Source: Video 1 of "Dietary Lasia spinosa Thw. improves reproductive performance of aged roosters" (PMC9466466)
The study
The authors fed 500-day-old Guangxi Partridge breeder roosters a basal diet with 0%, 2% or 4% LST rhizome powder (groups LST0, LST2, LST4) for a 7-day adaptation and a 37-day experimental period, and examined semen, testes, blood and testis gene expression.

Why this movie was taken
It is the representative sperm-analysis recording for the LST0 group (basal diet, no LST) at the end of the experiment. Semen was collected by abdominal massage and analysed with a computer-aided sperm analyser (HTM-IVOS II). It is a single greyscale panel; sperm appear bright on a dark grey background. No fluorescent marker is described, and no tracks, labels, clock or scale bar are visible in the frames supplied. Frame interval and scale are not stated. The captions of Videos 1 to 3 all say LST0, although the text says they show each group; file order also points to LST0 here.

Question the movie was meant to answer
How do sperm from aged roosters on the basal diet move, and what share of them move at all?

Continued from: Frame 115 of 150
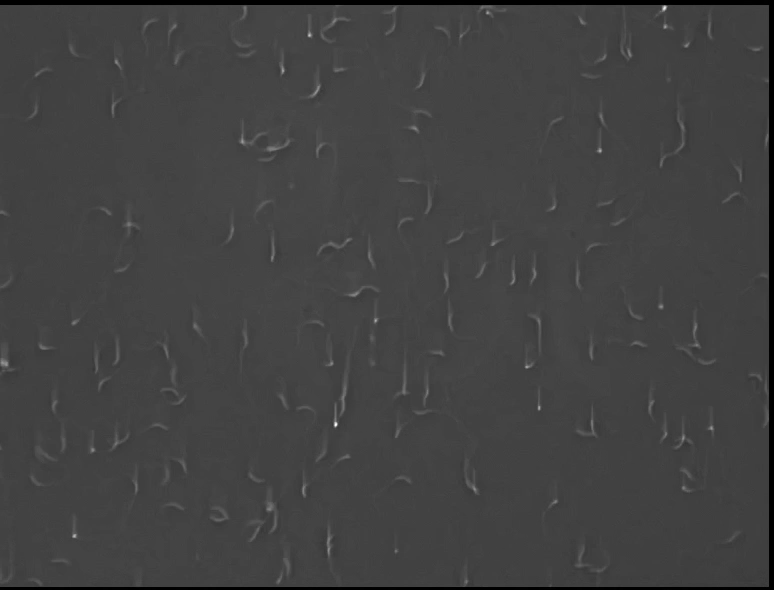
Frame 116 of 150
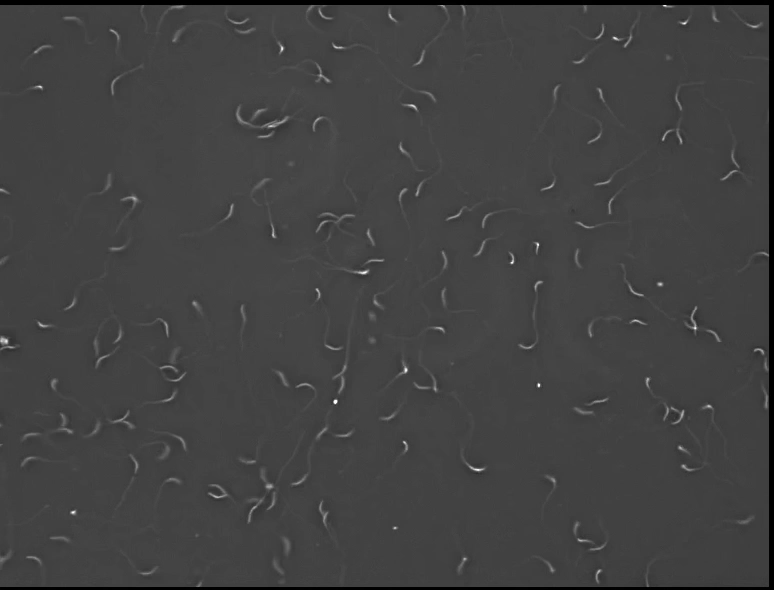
The sperm in this third field were carried bodily by the moving chamber. From one frame to the next, compact spots, the closed pair and the star at lower left all shift the same way by about a head length, along the line of the streaks. The streaks then vanish, confirming that they were motion blur and not flagella.

With the blur gone, real flagella appear: thin tails several head lengths long, pointing in many directions, some arched or S-shaped. Such bends fit waves passing along the axoneme, but a still image cannot show whether they are travelling, and an immotile tail can also be bent. Some heads changed outline beyond the shared shift, perhaps by beating, though the smear makes this comparison unreliable.

In the lower-left star, several heads converge on a small round body, possibly debris or a damaged cell to which they have stuck. Chance overlap remains possible, so later frames must test whether they separate.

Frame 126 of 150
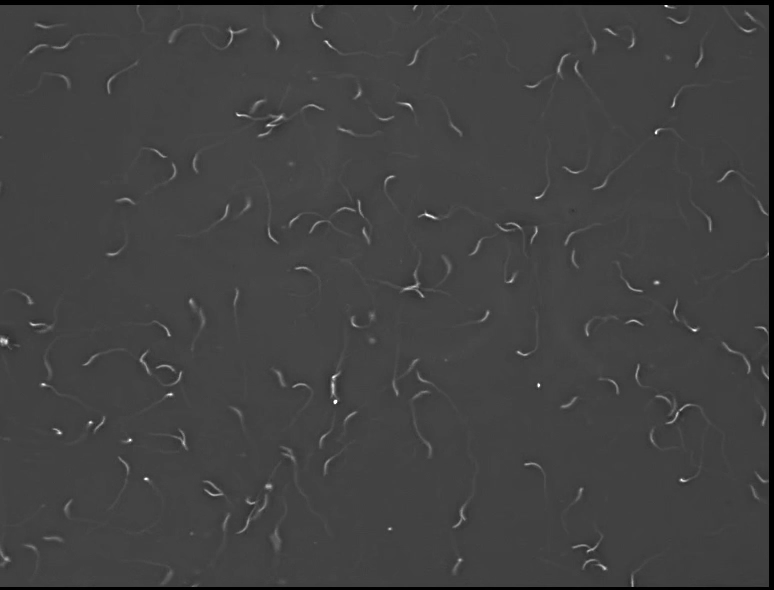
The chamber has come to rest, so the sperm's own swimming now shows, and this third field holds the same mix of progressive, held and inert cells. Several compact spots keep their places, and inert crescents drift past them at the same slow rate as in the earlier fields. Near centre, a sperm with a trailing tail glides nearly three head lengths on a nearly straight path. It meets others there to make a new star, which shows directly how a star can arise by crossing without agglutination. Below and to the right, another sperm advances about two head lengths as its head flashes from crescent to spot, probably rolling or tilting.

Left of centre, a sperm creeps about one head length onto two nearly stationary heads and lines up against them. Whether it passes or sticks is not yet clear.

The lower-left star partly loosens, so overlap explains some of it; the crescents remaining beside the round body may be stuck or simply inert. Near the left edge, a spot apparently opens into a crescent, again a poor match for debris.

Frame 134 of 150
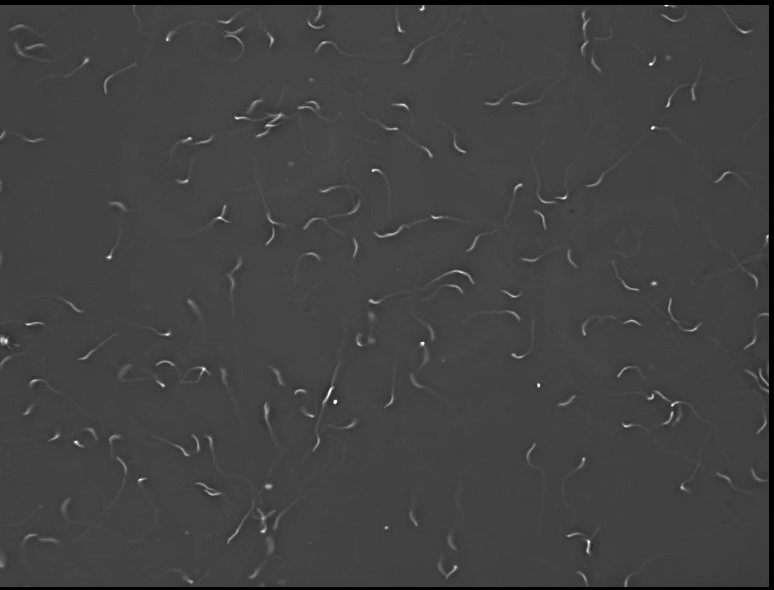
The progressive sperm are still beating strongly enough to undo their crossings, and the star seen forming near centre now falls apart. Its members separate, and one long-tailed cell heads off to the left, confirming transient overlap over agglutination. Just above, another sperm glides about two head lengths with its tail trailing. In the left half, one leaves a stationary neighbour and runs up alongside a different, long-tailed cell.

Below and left of centre, a sperm crosses a bright, compact spot and swims off, while the spot and a nearby straight head stay behind. The spot never opens into a crescent, so it is probably debris or a dead cell. Between these swimmers, an arched sperm flips to an end-on spot and back without travelling, as expected of a live axoneme with a held tail or unproductive wave.

Heads beside the lower-left round body also rearrange, which weakens my suggestion that they were stuck or inert. The pair of crescents to its left stays together, but the gap between the two heads gradually narrows until they nearly overlap. That slow change looks more like two inert cells tilting in the flow than like beating, so the pair remains a candidate for immotility.

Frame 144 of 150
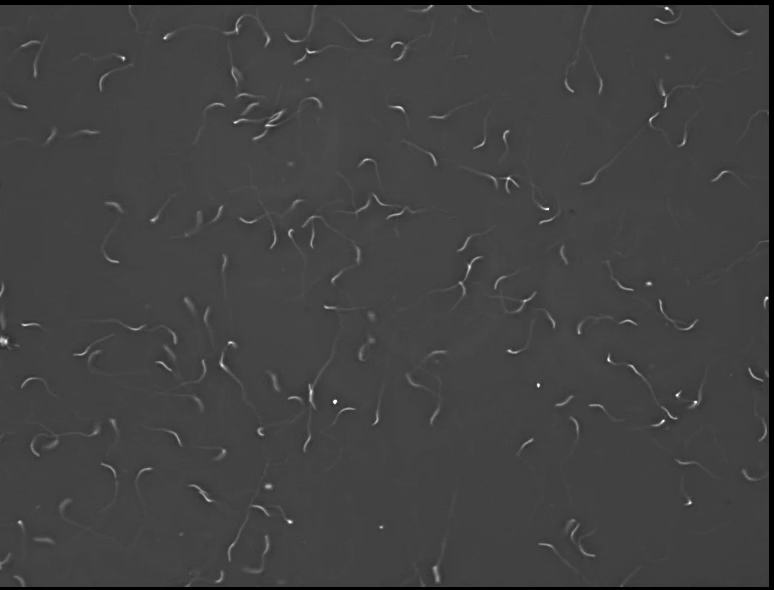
The progressive sperm keep leaving their crossings, and the lower-left star now comes apart too. Its round body is left without the heads that converged on it, so my suggestion that they were stuck to it looks wrong; chance crossing explains most of that group.

Below and left of centre, two curved heads close into a ring, which opens as one swims off. Beside them, another sperm travels nearly four head lengths on an almost straight path at an even pace, its tail trailing, as continuous dynein-driven beating would allow. Farther up, a sperm advances about one head length while its head passes from arch to end-on spot and back, again fitting a rolling beat.

Other active cells gain little: the hook-shaped sperm above centre keeps reshaping its head almost in place. The pair left of the round body closes until its two heads look like one line and then begins to separate again. So slow a change suggests inert cells tilting together in the flow, though a weak beat cannot be excluded. The core of the crowded upper-left group holds its arrangement, perhaps as overlapping inert cells. Some small particles shift slightly while the bright spot below centre stays fixed, so that spot is probably attached debris or a dead cell.

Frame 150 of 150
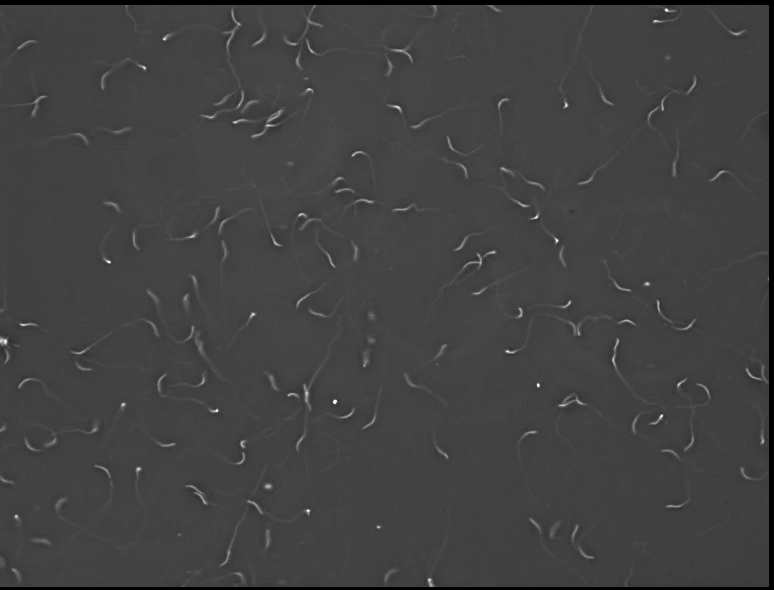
The sperm end the recording as they began it, with progressive, turning and inert cells side by side and no wave of arrest. In the left half, a hooked sperm leaves a long-tailed neighbour and advances nearly two head lengths, its head passing from crescent to spot to arch and back to spot, as a rolling, three-dimensional beat would produce. The neighbour goes the other way just as fast, with its tail nearly straight; it is the swimmer that had been covering ground steadily before. Above them, a sperm with a long, straight tail switches its head from crescent to spot in place, so it is probably beating while held.

The inert candidates change little: the pair by the round body stays together with only a slight further parting of its heads, and the upper-left group's core keeps its posture, although other sperm rearrange around that core.

Across three fields, many aged-rooster sperm still have working axonemes. Over any ten frames, roughly a quarter to two-fifths of the heads do no more than drift in an unchanged posture, while most of the rest travel, turn or change shape. Because live cells can look still for a while, that is only a rough guide to the share without movement. Without a time or length scale there is no speed, and this movie alone cannot show an effect of age or diet.

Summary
Rooster sperm swim when dynein motors burn ATP to slide axonemal microtubules, bending the flagellum and pushing the curved head forward. In this aged basal-diet ejaculate, cells used that machinery unequally. In the first field (frames 1–48), progressive and turning sperm moved among inert cells carried slowly by weak flow. The same drift, about a quarter of a head length in ten frames, ran through all three fields. In the second (frames 49–114), some sperm glided three to four head lengths on steady courses within seven frames, while others swung their heads almost in place. A sperm that looked inert at frame 84, its tail curled into a loop, unwound by frame 96, so a still posture did not prove death. In the third (frames 115–150), sperm showed the same mixture once the chamber came to rest; a star formed by crossing at frame 126 and dispersed by frame 134. The standstills at frames 37–47 and 103–113 are repeated images, behind which the cells kept moving, and frames 49 and 115 were field changes. No wave of arrest or widespread agglutination appeared.

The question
The movie answers partly. How they move is fairly clear: some sperm progress on straight or curved paths (frames 55, 62, 77 and 126), some turn or beat with little advance (frames 89 and 96), and others keep their posture and drift passively (frames 21, 55 and 114). The share that moves can only be bracketed. Over ten frames, roughly a quarter to two-fifths of the heads merely drifted in an unchanged posture, with similar values in all three fields, so a majority moved or changed shape. This is not an analyser's motility score: brief stillness hides live cells, crossings hide others, and the time step is unknown. Without time and length scales, speed is also unknown. By the same measure, far fewer heads held still in the two companion recordings (about one in twenty and one in seven), but one recording each, uncertain group labels and possibly different time steps mean this cannot show an effect of age or LST.

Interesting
First, swimming heads alternate between crescents and end-on spots (frames 32, 126 and 150). Sperm probably roll in a three-dimensional beat; I am fairly confident of out-of-plane motion, less so of full rotation. High-speed multifocal or holographic imaging could measure rolling and its handedness.

Second, some sperm swing or reshape their heads without advancing (frames 89 and 96). Beating is likely, but its cause is uncertain: a tail stuck to glass would be a chamber effect, an asymmetric wave a cell defect. Mouse sperm are known to tether loosely and reversibly to surfaces while still beating (PMC4354980). Filming whole flagella in non-stick and untreated chambers, with viability and mitochondrial dyes, would separate these causes.

Third, crossing sperm usually part again (frames 55, 134 and 144), while a few groups persist, such as the second-field star, in which one head nevertheless changed shape between frames 89 and 114. I am confident most contacts are transient, but unsure whether persistent groups reflect membrane adhesion, damage or overlap. Chicken sperm can agglutinate strongly: in the Sharkasi breed they form motile bundles (PMC9338266), and nothing like that is seen here. Dilution series, viability and lipid-peroxidation staining, and gentle flow could test this.

